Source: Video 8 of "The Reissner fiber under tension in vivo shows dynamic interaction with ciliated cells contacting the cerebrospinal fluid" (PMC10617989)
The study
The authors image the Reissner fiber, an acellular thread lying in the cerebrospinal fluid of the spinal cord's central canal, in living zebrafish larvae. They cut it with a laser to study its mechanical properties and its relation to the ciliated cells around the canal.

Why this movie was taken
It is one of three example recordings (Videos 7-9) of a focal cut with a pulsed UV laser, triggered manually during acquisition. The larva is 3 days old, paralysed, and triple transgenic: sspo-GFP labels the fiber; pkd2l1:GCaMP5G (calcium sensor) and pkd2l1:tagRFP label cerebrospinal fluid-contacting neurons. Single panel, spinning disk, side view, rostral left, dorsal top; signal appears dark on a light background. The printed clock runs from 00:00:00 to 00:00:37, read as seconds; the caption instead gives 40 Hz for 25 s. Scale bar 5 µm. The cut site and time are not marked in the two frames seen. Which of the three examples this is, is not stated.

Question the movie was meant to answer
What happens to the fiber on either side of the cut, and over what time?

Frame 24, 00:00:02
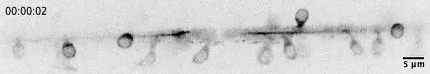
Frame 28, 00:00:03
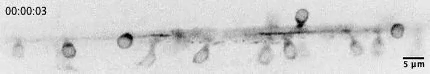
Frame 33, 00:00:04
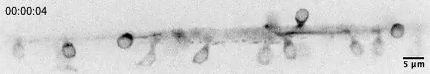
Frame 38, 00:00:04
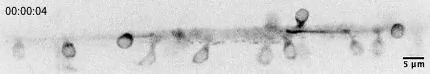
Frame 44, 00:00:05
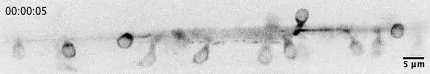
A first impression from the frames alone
A pkd2l1 neuron flashes apex first, then cell body, as the free fiber end passes its apical ending. Seen: when the caudal tip draws level with this cell and curves toward it, a compact spot at its apical ending darkens strongly. The blurred cell body follows within a frame or two, and both fade within a few clock seconds while the tip moves on. Known: these neurons are mechanosensory and depend on the fiber to sense bending. Inference: the moving end, or loss of a contact, may have opened channels in the apical ending, so that calcium spread to the soma. If so, a single passing fiber end can excite one neuron. It happened once, the cell is out of focus, and sspo-GFP shares the channel, so spontaneous activity or captured fiber could contribute.

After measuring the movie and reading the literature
Neuron flashes as recoiling Reissner fiber end passes
When a cut thread in the spinal canal of a larval zebrafish sprang back, one sensory neuron lit up at its tip and then in its cell body just as the free end passed; in one other larva whose thread recoiled faster, 7 of 13 measured neurons brightened together, but whether thread motion caused either flash is untested.

What is untested comes first: no movie here separates fiber motion from the laser pulse by a sham pulse, a second colour or a mutant, so cause is inferred.

Neurons lining the spinal canal sense bending, and the Reissner fiber helps them. Whether fiber motion can excite one directly in a living animal is open. In this cut, the caudal free end creeps back and at frames 30-31 draws level with the apical ending of a blurred dorsal pkd2l1 neuron. A fixed spot there brightens to 30 SD by frame 33 and fades with a time constant near 0.5 s; the cell body follows about one frame (0.13 s) later and fades over about 1 s. Glare alone does not produce that soma trace: a delayed, integrated copy of the spot fits far better than an instantaneous one. The spot does not travel as captured fiber would. The first reader's observation is confirmed, and calcium is the best reading.

The causal reading is weaker. Ten of 11 tip passages gave no soma event, and one ventral cell fired before the cut. From published ventral-cell rates I estimate a 1-4% chance of such a coincidence, but the event was chosen after the fact.

Video 7 adds support and a complication. The fiber recoils out of view within about five frames. Just afterwards 7 of 13 soma ROIs lie more than 5 SD above their pre-cut baseline, against at most two in 31 overlapping sham windows. All seven are ventral; none of the four dorsal ROIs passes, so Video 7 does not reproduce a dorsal response. Two cells 36 and 47 um from the cut rise by more than 100%, one at 37 um by 47%, one at 38 um not at all; the two nearest the cut do not change. That is not the pattern of laser injury, but there is no significant distance trend. Some distal cells begin to brighten before the free end arrives, under contaminating fiber light, so sliding, tension release or flow may matter more than the end itself. Pulse and recoil coincide, so a UV-evoked response is not excluded there; in Video 8 the one-second delay makes it unlikely. Video 9, a slow recoil, gave no clean tip-locked transient in 12 cells. A dependence on speed would fit, but rests on one larva per condition.

The passages of the source paper I read analyse these movies for retraction only; its calcium data come from separate recordings and show reduced activity. The Fig 3B panels fall outside the flash. Earlier work shows responses to bending and to direct mechanical stimulation through Pkd2l1. An acute response to fiber recoil was not found in print. The authors' recordings from 74 fish could test it.

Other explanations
1. Spontaneous transient, coincidental timing: about 35%. FOR: a ventral cell fires before the cut (frame 17); 1 of 11 passages works; dorsal cells did not respond in Video 7 (0 of 4). AGAINST: from the paper's ventral-cell rates (11-28% active, about 0.9 events/min) the chance of one event within +/-3 frames of any of 11 passages is roughly 1-4% (my estimate, post hoc; the rate for larval dorsal cells is not given). Independent spontaneous firing does not explain Video 7's synchrony.
2. Captured or torn sspo-GFP at the canal wall: about 5%. FOR: shared channel; the tail curves towards the spot. AGAINST: the spot does not move, rises over 3 frames and fades with a 0.5 s decay, and the soma follows with a longer decay. A small fibre-like remnant near x=281 persists over frames 38-45 without such a flash.
3. Out-of-focus fiber or spot light as the full account of the soma: about 3%. The residual changes sign over time (-4.5 to +3.6 SD).
4. UV injury or light response: about 5% for Video 8 (onset about 1 s after the flash; no other cell responds). It is the likely cause of the long bright cells beside the cut in Video 9. For Video 7 it is not excluded, because recoil and pulse coincide.
5. Focus, drift, scaling: about 1%.

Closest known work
NEAREST: PMC4786674 (opened): CSF-cNs respond to active and passive bending, dorsal ipsilateral cells most, Pkd2l1-dependent, with minimal activity in fictive escapes of paralysed larvae. Same cells and sense; its stimulus is tail bending. Left as new: a transient timed to recoil of a cut fiber, in a straight paralysed larva.
PMC10617989 (source, opened): same recordings; reports a later drop in spontaneous ventral activity, not an acute response.
PMC6143598 (opened): Pkd2l1 dense in the apical extension; mechanical stimulation of isolated CSF-cNs opens channels. In vitro, no fiber.
PMC6493769 (opened): apical extension size tunes the bending response. No fiber cut.
PMC7591253 (opened): embryos without fiber lose ventral, not dorsal, calcium activity; dorsal transients are sparse and fiber-independent, which counts somewhat against a fiber effect on a dorsal cell.
Orts-Del'Immagine 2020 (fiber needed for the response to curvature) is cited in the source; not found in the searches and not read.

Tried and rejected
Glare from spot or fiber as full account. Moving fiber fragment (fixed centroid). Drift. Duplicate frames. A general rule that every tip passage excites a cell (rejected: 1 of 11 in Video 8; none clean in Video 9). Video 9's bright cells as a repeat (rejected: they adjoin the laser spot and rise at the pulse). Video 9 events at frames 87 (x=270) and 102 (x=415): slow rises, the first near the laser spot, the second with fiber in the ROI. A distance trend in Video 7 (not significant). Video 11 as a sensor-free control: opened, cut near frame 106, flashes not scored. Videos 5 and 6: no tip passage to test.

